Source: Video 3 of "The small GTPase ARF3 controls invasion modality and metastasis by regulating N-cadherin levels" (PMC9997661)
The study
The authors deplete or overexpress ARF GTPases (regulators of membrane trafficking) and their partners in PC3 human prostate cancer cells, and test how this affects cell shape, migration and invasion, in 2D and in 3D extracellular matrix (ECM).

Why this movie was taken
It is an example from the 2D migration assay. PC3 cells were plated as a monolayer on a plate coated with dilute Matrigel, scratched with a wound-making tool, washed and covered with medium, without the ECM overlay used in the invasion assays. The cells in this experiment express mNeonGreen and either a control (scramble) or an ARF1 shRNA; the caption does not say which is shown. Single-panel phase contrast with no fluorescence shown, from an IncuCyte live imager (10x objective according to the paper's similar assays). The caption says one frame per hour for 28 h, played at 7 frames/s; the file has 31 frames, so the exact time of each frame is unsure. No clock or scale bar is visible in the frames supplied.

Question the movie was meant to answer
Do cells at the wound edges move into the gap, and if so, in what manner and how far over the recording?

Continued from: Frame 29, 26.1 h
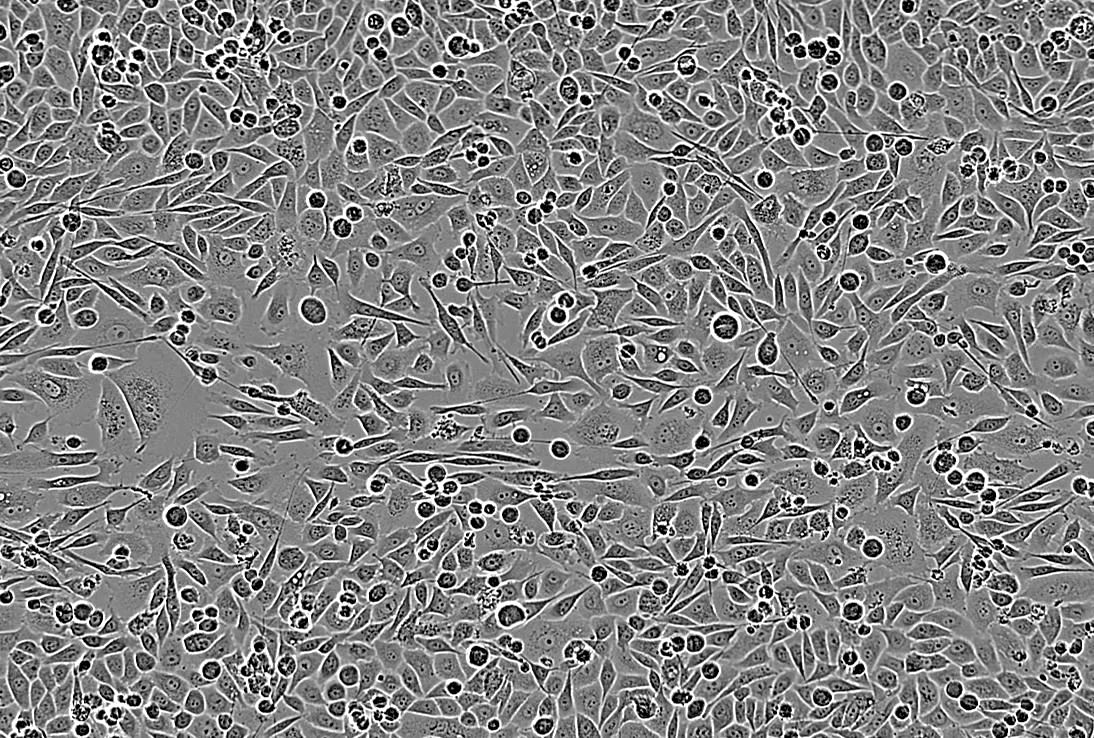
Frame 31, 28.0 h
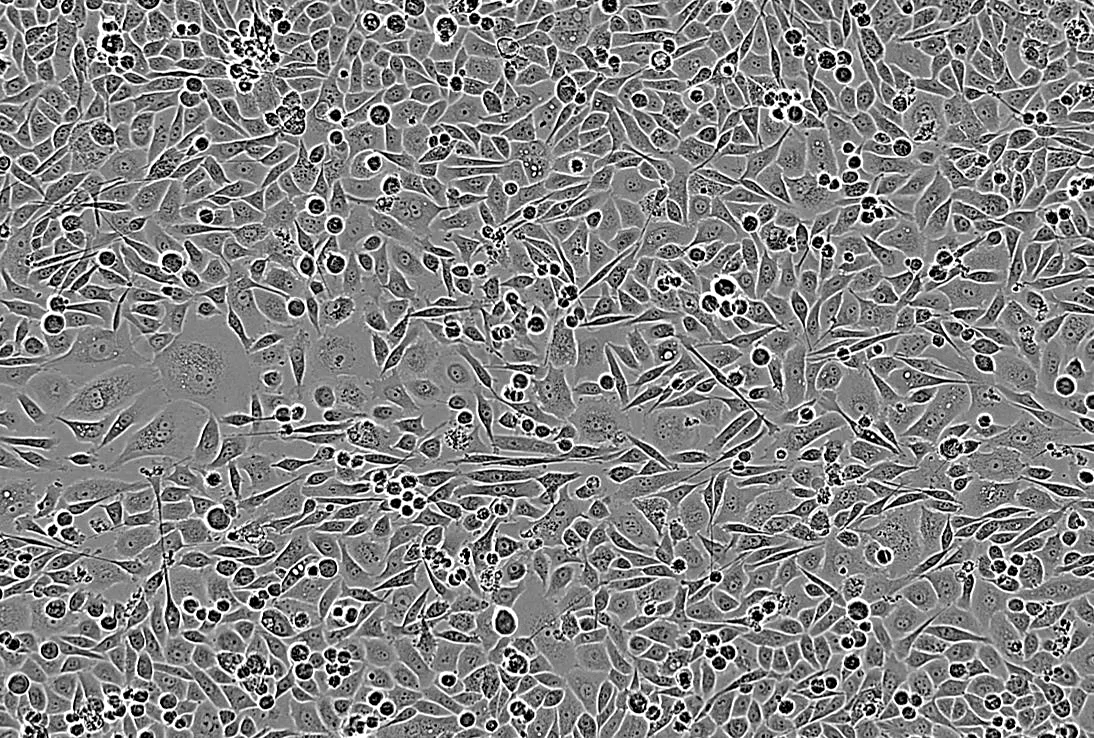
The PC3 cells have almost closed the gap by the end, and the rest is local rearrangement. The giant granular cell has crawled on, more along the gap than across it but now past the midline toward the upper border, parting from its concave neighbour and changing from a fan to a rounded sheet with a broad flat margin. Actin-driven spreading has probably become less polarised once contact on one side was lost. The neighbour has spread too, yet small bare pockets remain around them.

The large smooth sphere gave way first to two unequal round cells, then to a cluster of four near its former place. The pair fits the metaphase plate I inferred; four cells suggest multipolar or successive division of a polyploid cell, unless loosened neighbours joined them. Large smooth rounded cells are now about twice as common across the field as during the first 20 h, consistent with more mitosis.

A lower-side cell has stretched a long, thin process that ends in a fanned foot on old cell remnants near the giant cell, perhaps gripping them. No thin process now ends at the former convergence point elsewhere in the gap, so that adhesion was temporary. Spindle cells still lie along the gap. Overall, both borders contributed loosely joined crawlers, the upper one more. Division's share is unmeasured but may be considerable: PC3 cells in a comparable scratch assay doubled in about 14 h (PMC4506581).

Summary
PC3 cells close a wound by dispersed crawling: free space lets them polarise, and protrusion, adhesion and rear retraction, presumably driven by actin and myosin, carry them in as loose streams and single cells. At 0 h the upper border already had ragged lamellae, while the lower was crowded with rounded cells, some of which later spread; even an isolated round cell inert for over 5 h then flattened and crawled away. By 7.5 h both borders had loosened and most lone cells kept changing heading, though one file leader later held its course along the gap for almost 4 h. By 12.1 h each front had covered about a third of the original gap width, and a probable mitosis had added two cells inside it. The lower front then largely stalled along a nearly straight edge, gaining only about 4% of the width by 17.7 h while the upper gained about 23%. Pairs, files and lateral groups formed but rarely lasted, suggesting weak cohesion. From 19.6 h opposing cells met at many points. By 28 h the gap was almost filled, with small bare pockets, many spindle cells lying along it, and large rounded cells about twice as common as during the first 20 h, consistent with more mitosis.

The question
Yes: cells from both edges enter the gap and nearly close it by 28 h. They move as loosely joined streams and individuals with spindle or fan shapes, not as a cohesive sheet (7.5 and 12.1 h). By 17.7 h the upper front had covered roughly 57% of the original width and the lower roughly 38%, leaving a narrow, uneven strip; 28 h shows near closure. In the same paper's invasion movies (Videos 4 and 5), cells enter as sheets or chains and the gap is still largely open after a day. The movie answers manner and relative extent clearly. It answers distance and rate only partly, without a scale bar or exact times. Division contributes an unmeasured share that could be considerable, because PC3 cells in a comparable scratch assay doubled in about 14 h (PMC4506581). It cannot show an ARF1 effect, because the condition is unstated and no comparison is shown.

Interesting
1. The lower front stalls just behind a faint line of specks already present in the gap at 0 h, and at 28 h cells are most strongly aligned along the gap in a band there. A tool-made groove or matrix edge may guide them. Moderately confident; crowding could also align cells. Test: image fluorescent Matrigel, and compare tool wounds with removable-insert gaps.

2. Giant granular cells crawl and spread into openings, and one large sphere was replaced by two unequal round cells, then by a cluster of four. Enlarged, drug-induced polyaneuploid PC3 cells are more motile than their parents but are described as non-dividing (PMC10338627), so a dividing giant would be notable. Giant size is clear; ploidy and multipolar or successive division are tentative. Test: histone and tubulin reporters, imaged every few minutes, with DNA content measured.

3. Some process tips stay nearly fixed while cell bodies move or tails lengthen, one for at least 6 h. Slow rear-adhesion release may limit speed. Confident of the fixation, unsure of the mechanism. Test: live paxillin imaging with FAK or myosin inhibitors, in identified control and ARF1-depleted cells.

